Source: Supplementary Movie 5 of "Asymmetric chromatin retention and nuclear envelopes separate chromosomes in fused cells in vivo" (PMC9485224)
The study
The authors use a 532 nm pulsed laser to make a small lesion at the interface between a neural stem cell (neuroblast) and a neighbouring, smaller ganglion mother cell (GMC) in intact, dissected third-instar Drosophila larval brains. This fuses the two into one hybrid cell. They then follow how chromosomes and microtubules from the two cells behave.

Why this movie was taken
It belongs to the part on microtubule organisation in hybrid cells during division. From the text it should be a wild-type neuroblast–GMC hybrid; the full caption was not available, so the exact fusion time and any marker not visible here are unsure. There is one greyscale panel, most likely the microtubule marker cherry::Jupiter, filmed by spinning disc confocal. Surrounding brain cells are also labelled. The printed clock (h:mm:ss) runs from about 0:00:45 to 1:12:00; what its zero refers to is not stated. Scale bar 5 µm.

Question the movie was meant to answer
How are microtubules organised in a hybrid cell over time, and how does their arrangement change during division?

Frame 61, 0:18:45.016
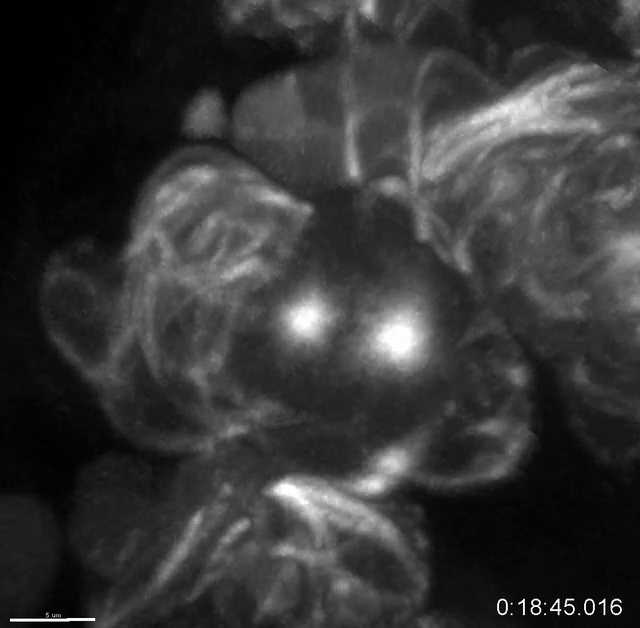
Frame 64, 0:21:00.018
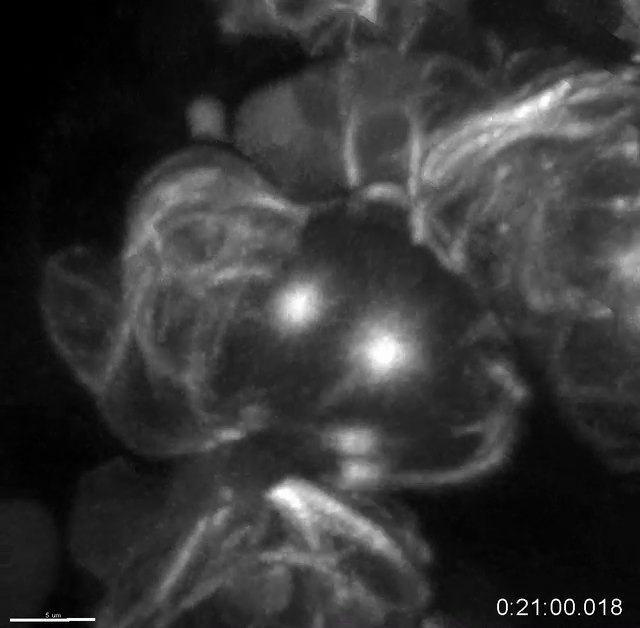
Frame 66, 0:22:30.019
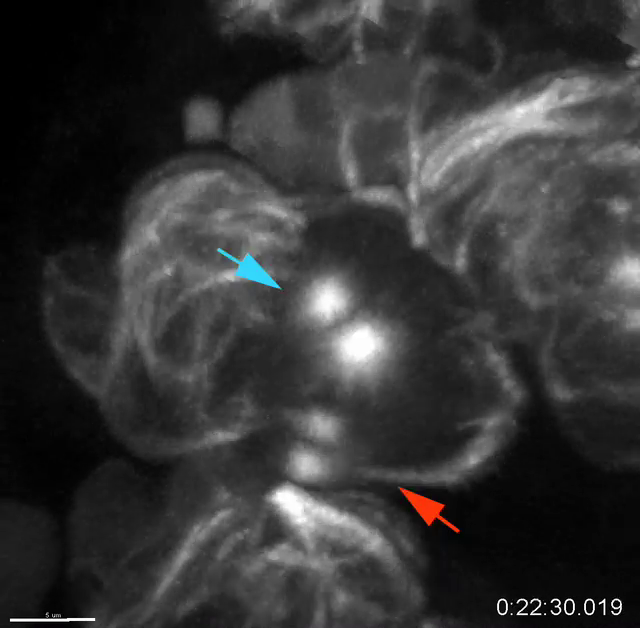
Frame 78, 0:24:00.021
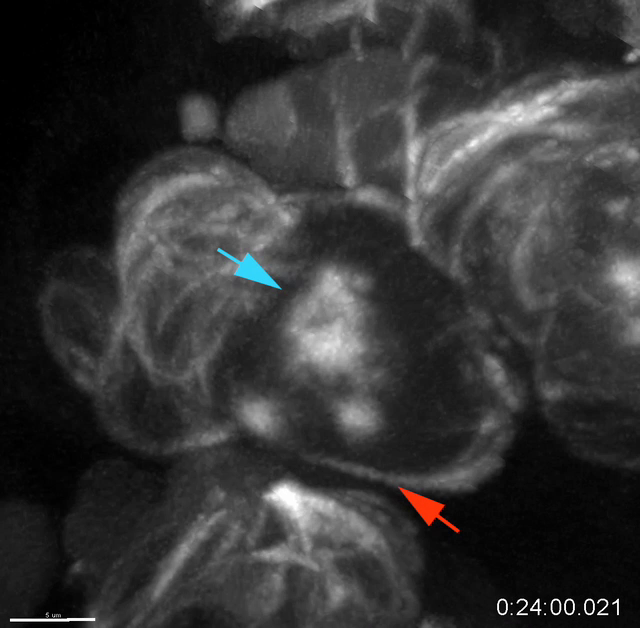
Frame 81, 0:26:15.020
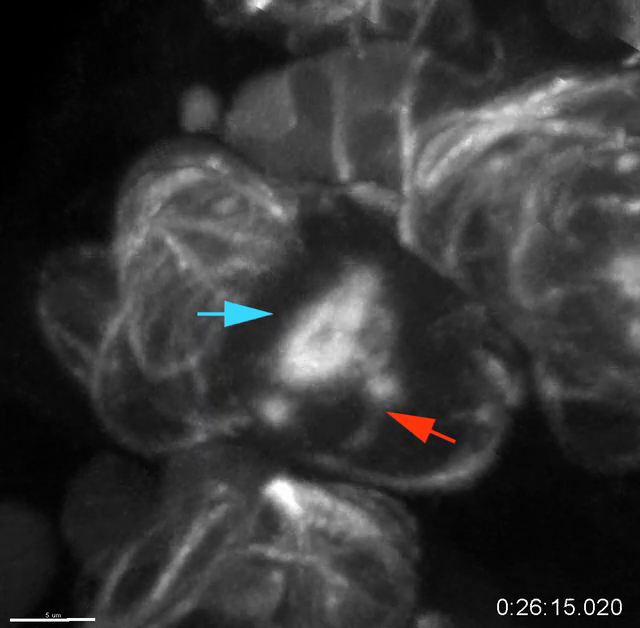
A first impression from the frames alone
Asters and spindles keep the size of their cell of origin in apparently shared cytoplasm. The movie shows the presumed GMC foci staying much smaller and dimmer than the neuroblast asters from 18:45 to 22:30, with no sign of equalising. When both spindles can be seen at 27:45-28:30, the GMC spindle is about 5 µm long and clearly shorter than the neuroblast's. In other systems, centrosome and spindle size often scale with cytoplasmic volume and limiting soluble components, so one mixed cytoplasm should push the two sets toward the same size. My inference is that size is carried by the organelles, through PCM scaffold amount, chromosome and kinetochore state or a lag in maturation. The alternative is that the cytoplasm is poorly mixed. The hybrid is a natural test of intrinsic against cytoplasmic scaling.

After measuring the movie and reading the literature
Small asters in a fused fly cell
In one fused fly brain cell the daughter cell's microtubule asters are at first clearly smaller than the stem cell's, but the stem cell's asters then shrink until the two sets differ by about a seventh, so this movie cannot show whether asters keep the size of the cell they came from.

The tests that would settle this are missing: no envelope, PCM or mixing marker, no stacks and no unfused GMC reference. The strictest comparison available went against my first reading, and I have corrected it.

The hybrid in Movie 5 (n = 1) holds two neuroblast (NB) asters and, from about 18:00, two separating GMC foci. Between 18:45 and 22:30 NB asters integrate to 138-152k and GMC foci to 76-113k. Clipping of NB cores hides part of the gap. The first reader's early observation is real, although long freeze frames leave about 14 time points.

The gap then narrows, because NB asters fall at about 23:15-24:00, not because GMC foci grow. At frame 78 they read 103-104k and 82-88k. Later, the free NB apical pole (frames 95-103) averages net peak 121, half-width 0.85 um and integral 78k; GMC poles (frames 78-83) average 117, 0.75 um and 67k. Against convergence at equal stage: most of these GMC values probably precede GMC envelope breakdown, which cannot be seen here. Before each set's own breakdown, GMC is about half of NB (48-89k against 105-138k). Only frames 82-83 compare both after breakdown (71k against 78k).

The GMC spindle was about 4.4-5.2 um at 27:45-28:30, with NB about 8.5 um at 28:30. It read 6.7-7.9 um at 30:45-31:30, still below the NB value of 9.0-9.8 um. These are hand-read 2D lengths.

Of two other hybrids with measurable asters, one repeats the early gap. Movie 3 moves from about 0.4 to 0.8, with a contrary 0.3 between. Movie 12 shows no consistent gap, but its GMC measurements are weak and late values fall below NB. Movie 4 shows a shorter upper GMC half-spindle. Fig. 3b shows broadly similar MTOCs, one fainter. The paper's finding that X-type spindles follow earlier fusion fits maturation with time in shared cytoplasm, but that is inference from n = 1. Fig. 2h, where most parallel spindles form together, weakens a long stage lag.

I favour incomplete maturation combined with the NB fall at breakdown (about 50%). Organelle-carried size stays possible (25%), as do poor mixing (15%; GMC foci lie at a compartment border until about 20:15) and projection (10%).

The source is the only paper I opened. Figs 2, 3 and 5 and the text passages read give no aster-size or spindle-length plot; Figs 1, 4, 6, 7 and the images of Supplementary Figs 3 and 5 remain unopened because no calls were left.

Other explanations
1. Size carried by the organelle or cell of origin, about 25%. For: two-fold pre-breakdown gap, residual 11-14% later, GMC spindle shorter in Movie 5 and, in its upper half, Movie 4 (tips about 50 px apart). Against: peaks nearly equal later, no consistent gap in Movie 12. 'Size of cell of origin' itself is untested because no unfused GMC was measured.
2. Poorly mixed or still separate cytoplasm until about 21:00, about 15%. For: GMC foci sit at the border of a separate-looking compartment at frames 42-62 and enter only at 63-66. No membrane or mixing marker; untested.
3. Projection, tilt and display, about 10%. Clipping cannot create the aster gap, but depth could dim GMC foci and tilt could shorten the GMC spindle; no stacks available.
4. Chromosome or kinetochore state limiting spindle length: untested here, not given a separate probability.

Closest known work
Only paper opened (passages): PMC9485224, the source. Same cells, four centrosomes, dual spindles, timing of II and X types; aster size and spindle length not measured in the parts read. What would be left as new is an aster-size comparison between the two sets. Abstracts only, not opened: PMC11839165 (shared enzyme pool gives equal centrosomes), PMC10898259 (centrosome size and the cell-cycle oscillator in fly embryos), PMC9156973 (Polo pulse in centrosome assembly), PMC11252449 (centrosome age and half-spindle asymmetry), PMC3576809 and PMC4757572 (spindle size and cytoplasm). By abstract none fuses unlike cells. Searches: checks.

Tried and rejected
Withdrawn: my first statement that stage-matched poles agree, since most GMC values precede its inferred breakdown, and the label 'artefact', since the early gap is real. Rejected: NB peak brightness while clipped; first aster measure after breakdown, contaminated by spindle (replaced); freeze frames as separate times; lower spindle ends in Movie 4, merged with bright neighbours; Movie 12 frames 221-231, drifted, though their values (13-15k GMC against 19-23k NB) went against my reading; Movie 14, GMC asters unresolved.

